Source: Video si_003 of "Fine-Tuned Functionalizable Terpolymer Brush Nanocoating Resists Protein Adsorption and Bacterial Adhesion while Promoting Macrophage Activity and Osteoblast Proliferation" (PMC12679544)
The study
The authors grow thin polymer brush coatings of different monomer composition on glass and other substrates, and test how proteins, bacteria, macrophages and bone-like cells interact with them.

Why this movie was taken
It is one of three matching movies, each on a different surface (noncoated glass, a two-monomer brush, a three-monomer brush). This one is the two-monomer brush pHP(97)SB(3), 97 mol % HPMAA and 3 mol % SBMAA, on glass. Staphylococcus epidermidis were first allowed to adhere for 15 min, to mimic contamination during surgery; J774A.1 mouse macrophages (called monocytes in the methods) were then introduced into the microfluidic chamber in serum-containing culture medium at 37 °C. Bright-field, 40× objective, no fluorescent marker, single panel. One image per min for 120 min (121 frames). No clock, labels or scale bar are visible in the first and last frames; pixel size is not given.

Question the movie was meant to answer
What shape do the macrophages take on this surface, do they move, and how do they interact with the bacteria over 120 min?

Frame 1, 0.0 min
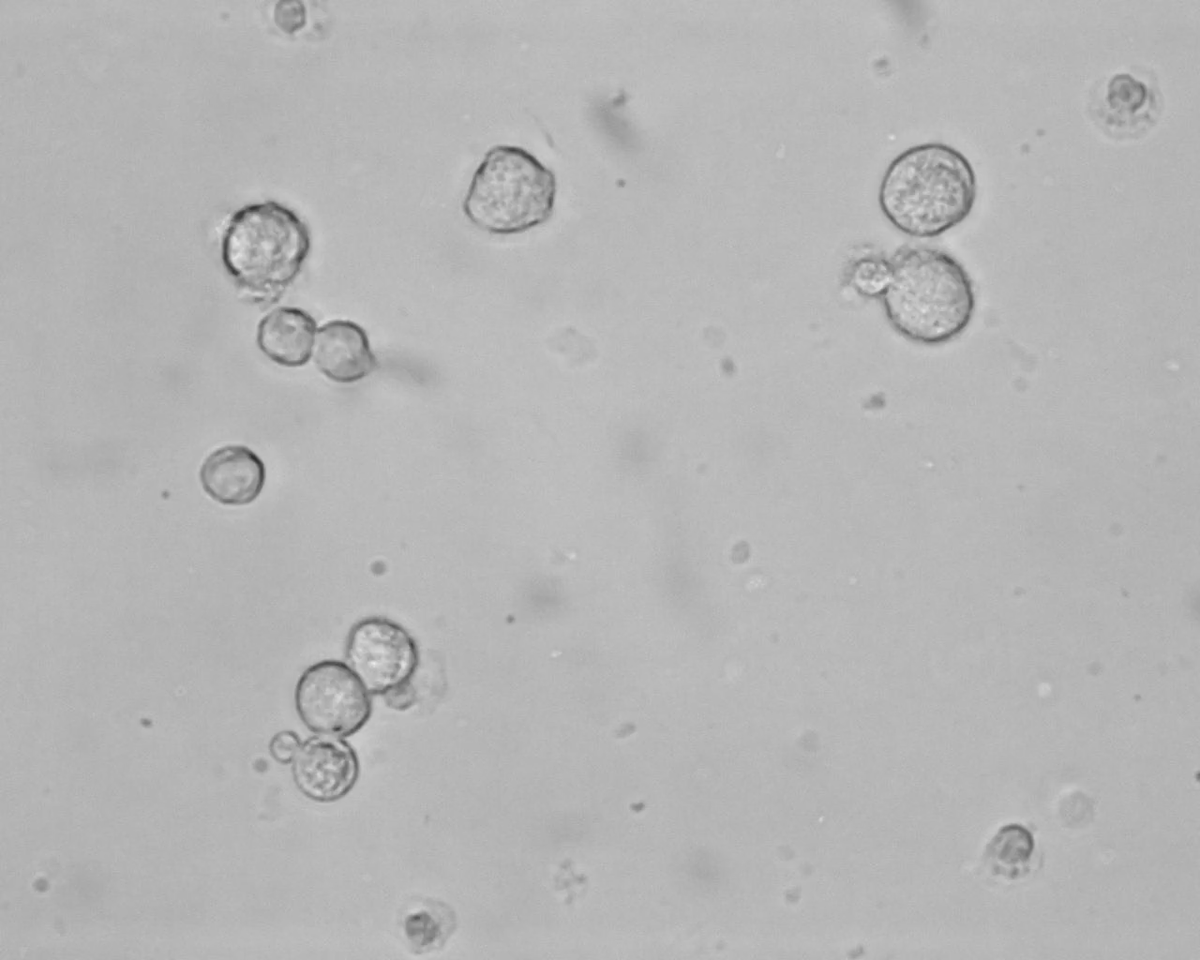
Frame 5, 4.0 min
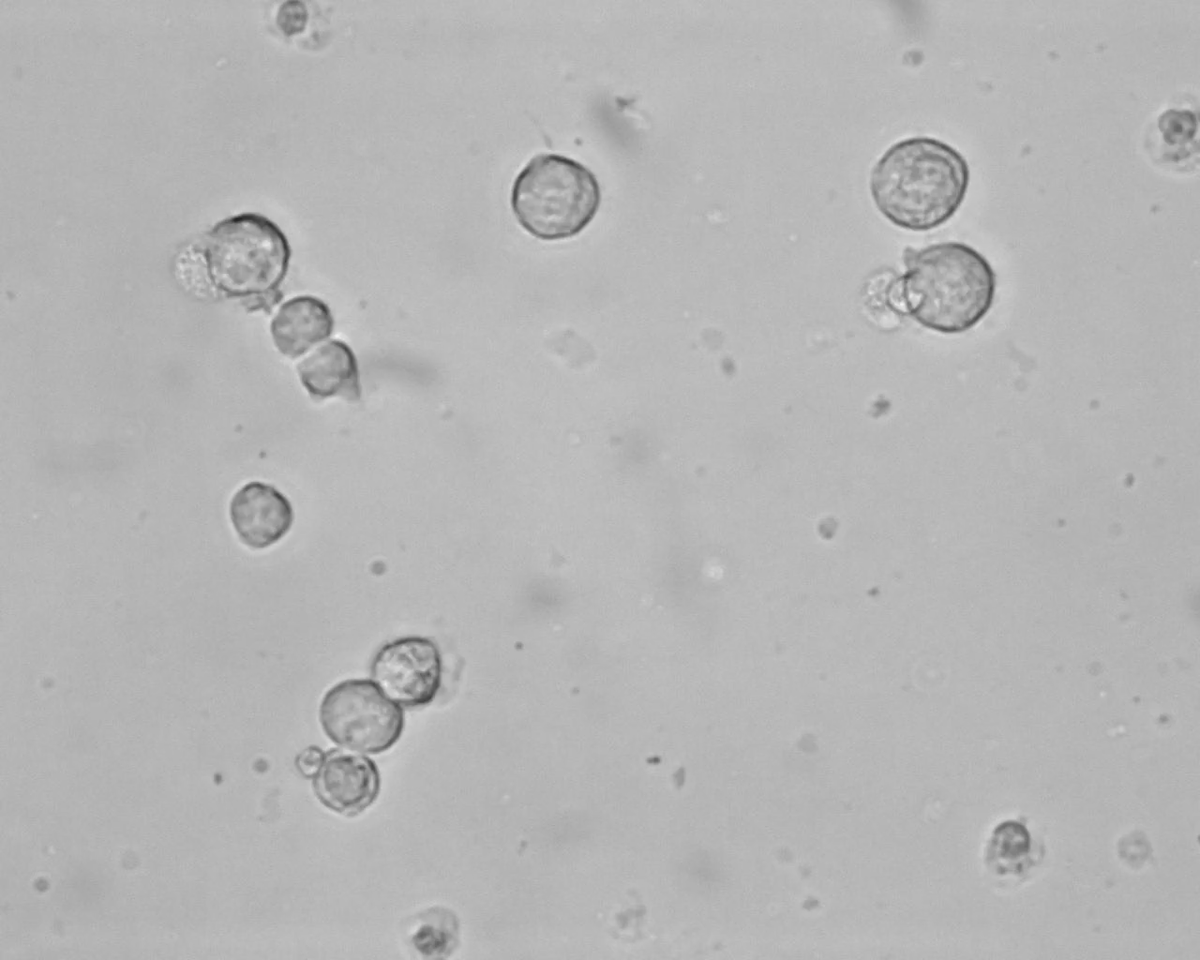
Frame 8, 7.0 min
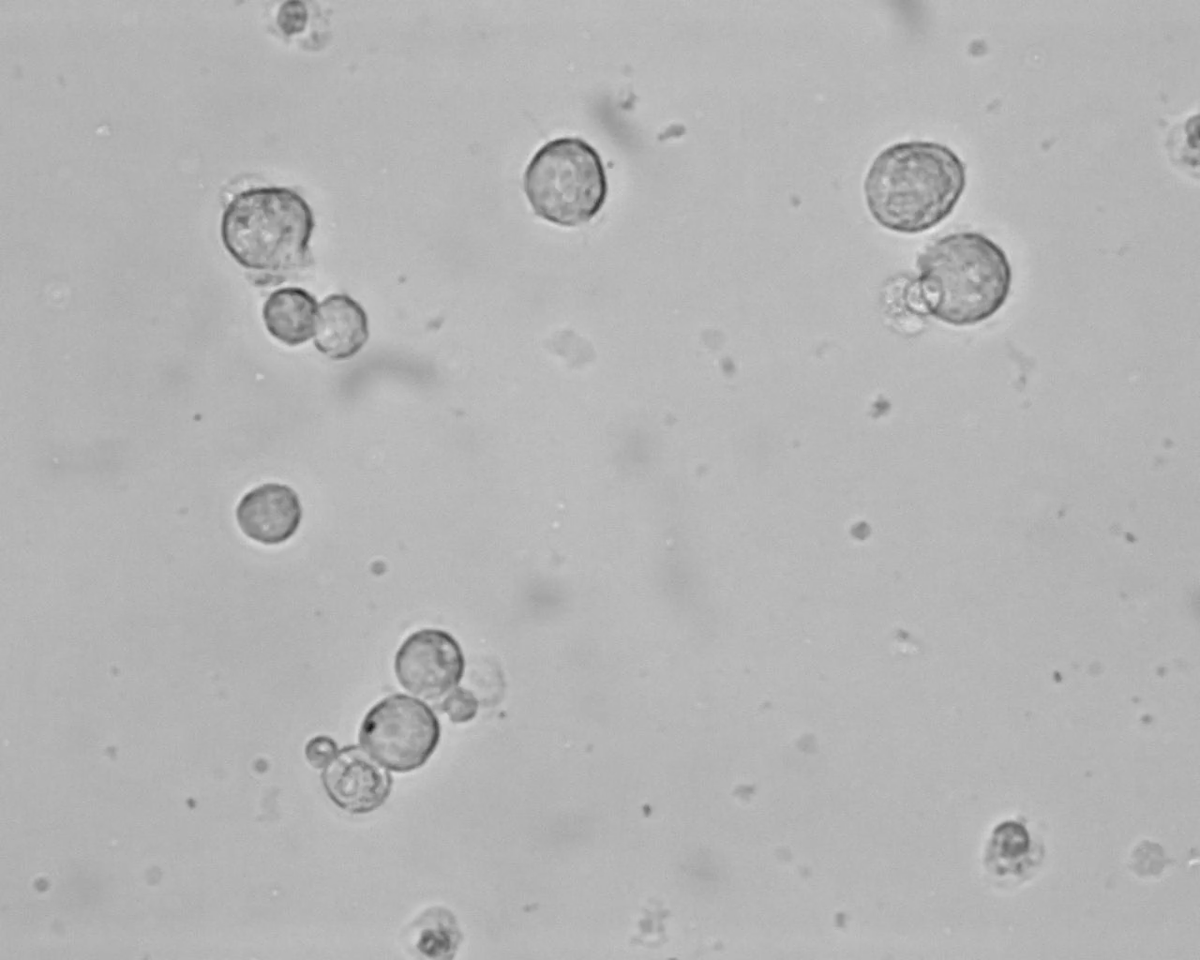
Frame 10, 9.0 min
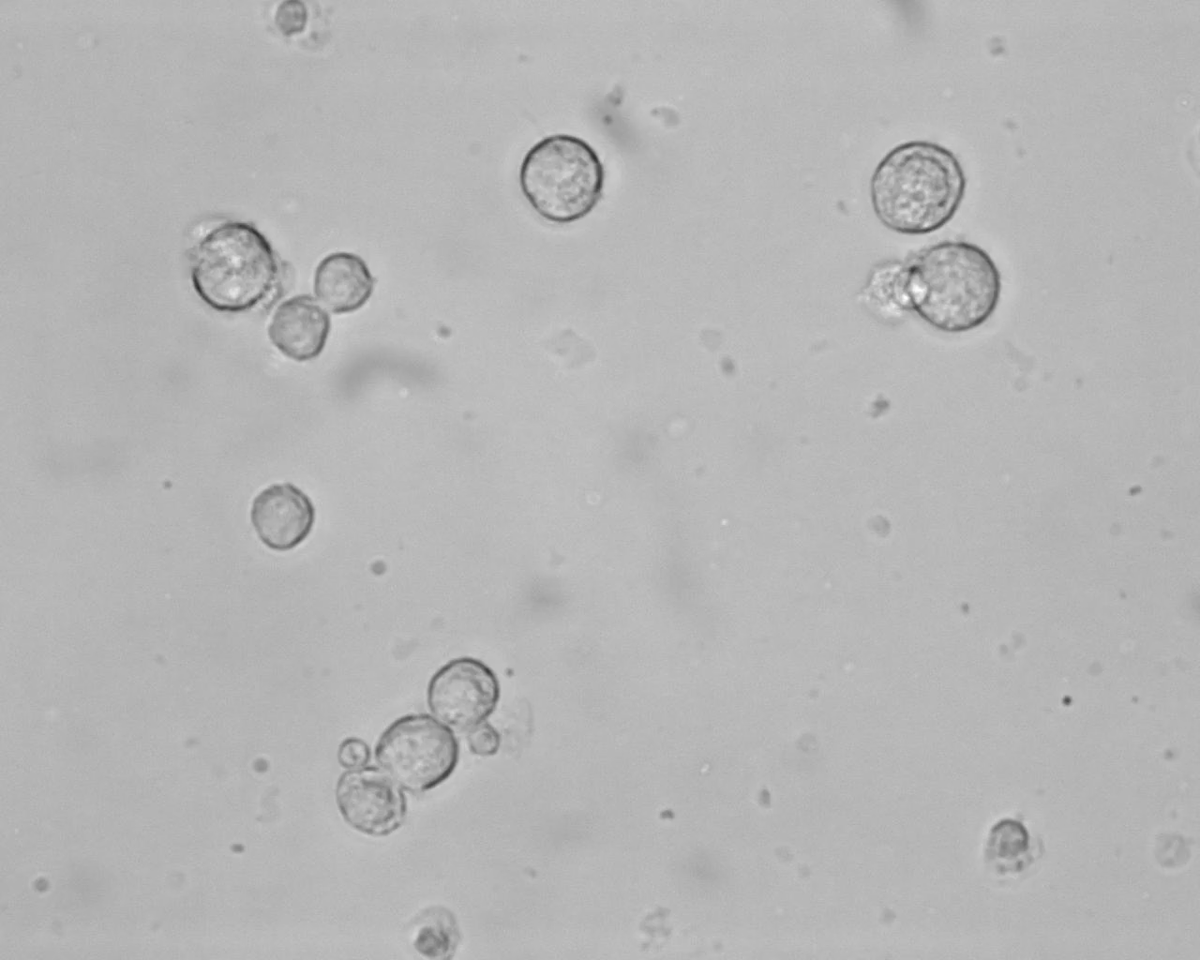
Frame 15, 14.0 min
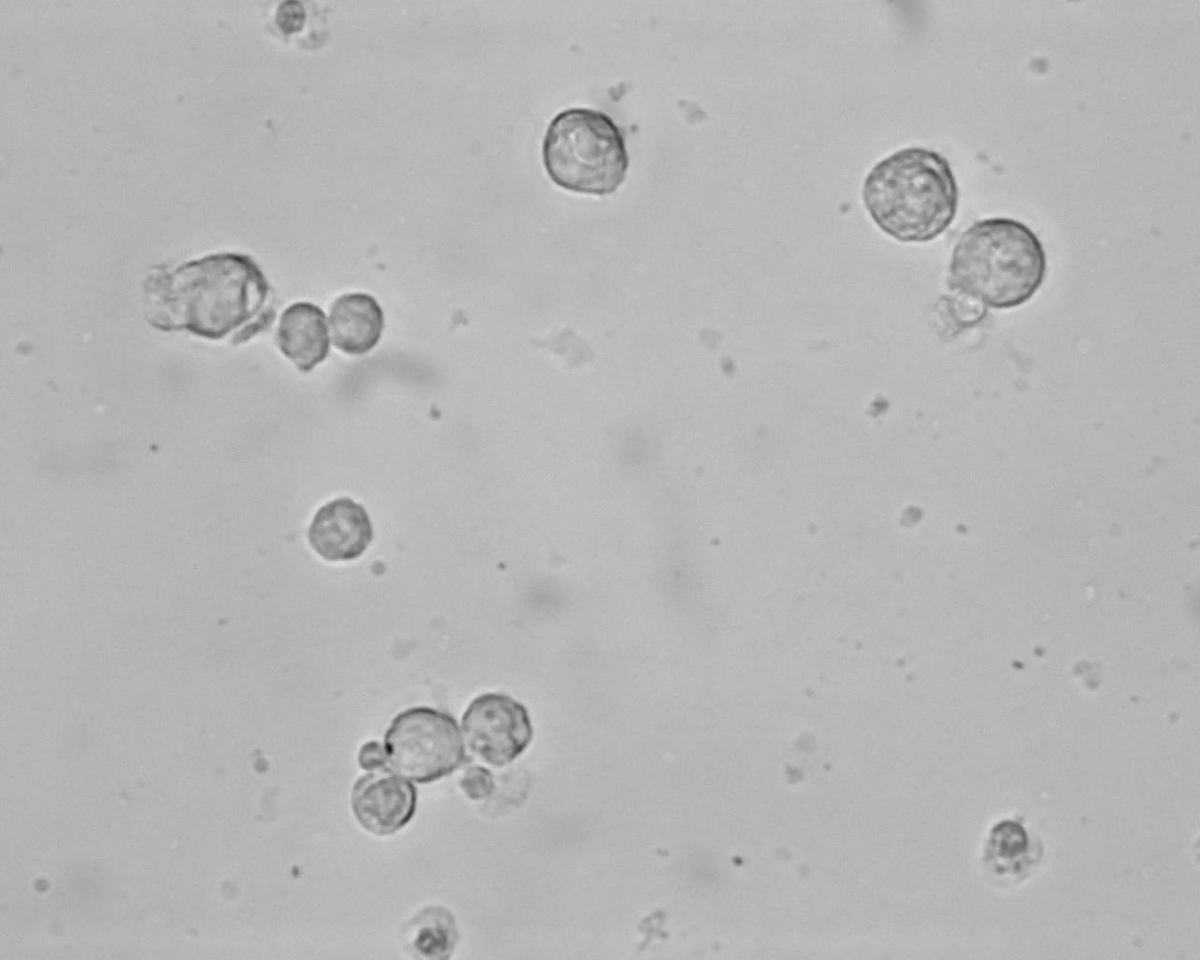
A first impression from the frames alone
Macrophage travel has two phases: early one-way displacement, then long confinement without spreading. Seen: the lone cell moves about two to three of its own diameters in one direction during roughly the first 30 min, then stays within about half a diameter for the remaining 90 min. The trio travels the same way until about 50 min, then also stays near one place along that direction. The far pair barely translates at any time. The notes describe movement as wandering throughout and miss this change. Inference: either residual chamber flow decays after loading, or the cells gain a weak tether on the brush that stops travel without supporting a lamella. The second would be adhesion without spreading, which an endpoint shape measure would miss. The lone cell and trio stop at different times, which fits a single decaying flow less well, though flow could differ across the chamber.

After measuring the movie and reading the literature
A few drifting round macrophages catch without spreading
On slippery polymer coatings some round macrophages are first carried along at about the speed of nearby floating specks, and a few (3 of 17 tracked cells by a strict rule) are then held near one spot without visible spreading while the specks drift on, so part of their apparent mobility is passive.

The limits come first. A firm carry-then-hold sequence occurs in 3 of 17 tracks on the two brushes (1 of 6 here, 2 of 11 on the terpolymer); the reverse order occurs in 3 of 17. What holds the cells was not seen, and pump status and contact imaging are unavailable.

Within those limits the reader's main cell is real. The lone small macrophage covers 42.5 µm in 30 min and then stays within about 5 µm of one point for 90 min. Its mean squared displacement climbs with lag early and is flat late. Debris in the same frames does not shift. Simulated cells that drift freely at the measured rate never produce a held window. The trio travels 91 µm in the same direction and slows at 48-62 min, but the frame edge cuts it, so its hold is only partly shown. The far pair hardly travels.

The reader offered flow decay or a weak hold. Free specks help to separate them. They drift in the lone cell's early direction for the whole movie, falling from about 9 to 6 px/min at lag 1, while stuck specks give 0.2. The lone cell and trio start at 5.7 and 6.0 px/min, so their early travel is best read as passive carry. After min 32 the specks around the lone cell still move at 4.5-5 px/min and the cell does not. So the drive weakens but the lone cell is also held, with no growth in contour area. Both of the reader's causes contribute. Specks may ride at a different height, which cannot be excluded.

Against a simple story, the central cell moved off the drift axis, and one group stayed an hour and then moved. Undrifting random walks also give an occasional held window, so only runs of them count.

Bare glass lacks carry, but its specks also drift far less. It therefore cannot show that the brush alone causes the travel, and comparing the movies by eye is confounded.

The paper says brush cells show enhanced mobility and migrate efficiently with pseudopodia; the passages and figures read (Fig. 5, Fig. S9) give no tracks or drift correction. Tethered confinement is known for bacteria and tether-based arrest for monocytes. What remains is a small new case of a known kind, and a caution about mobility. The deciding tests are to confirm pump status, subtract drift, and step the shear while imaging contacts by interference reflection.

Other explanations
1. Residual flow simply decays: 0.08. For: drift does fall, about 20-35% here and 45-60% in si_004. Against: it stays near 5 px/min by the lone cell after it stops; objects stop at 30 and 62 min and one starts late.
2. Active crawling that then rests: 0.12 for the lone cell, higher for the central cell. Against: speed and direction match the specks, no lamella. For: off-axis motion of the central cell; blebs on the big cell.
3. Lodging on a brush defect or stuck bacterium: not separable from a tether. The round spot beside the lone cell sits at the same place in si_004, so it is optical dirt.
4. Specks ride at a different height and feel flow the cell does not: cannot be excluded; the early match in speed argues against it.
5. Chance pauses of a random walk: excluded for the lone cell, not for single held windows elsewhere.
6. Stage or segmentation artefact: <0.02.

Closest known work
Nearest opened: PMC3656870 (passages): monocytic THP-1 cells held by long membrane tethers on VCAM-1, with a model of a sphere on a tether under drag. Same possible mechanism; differs in specific ligand and AFM forces. Left as new: a J774A.1 case on a low-fouling brush under a very slow drift, with mechanism unshown.
PMC5491521 (passages): bacteria on glass, confined Brownian motion with flattening MSD read as reversible tethers. Same logic; nanometre amplitude.
PMC3716708 (passages): J774A.1 and staphylococci on glass, 2 h without flow. Same assay; no brush or drift analysis in the passages read.
PMC12679544 (source, opened): same movie, mobility only.
PMC8114785: search abstract only. Saldarriaga Fernández et al. (PEG and macrophage motility) is cited in the source, not opened.

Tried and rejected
Stage drift and repeated frames. Shared vibration: step correlations near zero. Early speck analyses were ambiguous (chain-linking in a check found mostly stuck specks, near-zero mean), replaced by Gaussian pair fits with controls. No visible tether. Glass as a clean no-carry control: rejected because its speck drift is small. 'Two phases' as a general rule: rejected. Ensemble cell velocity shows a +x bias mainly at 0-10 min. Checks returned nothing and were rerun.

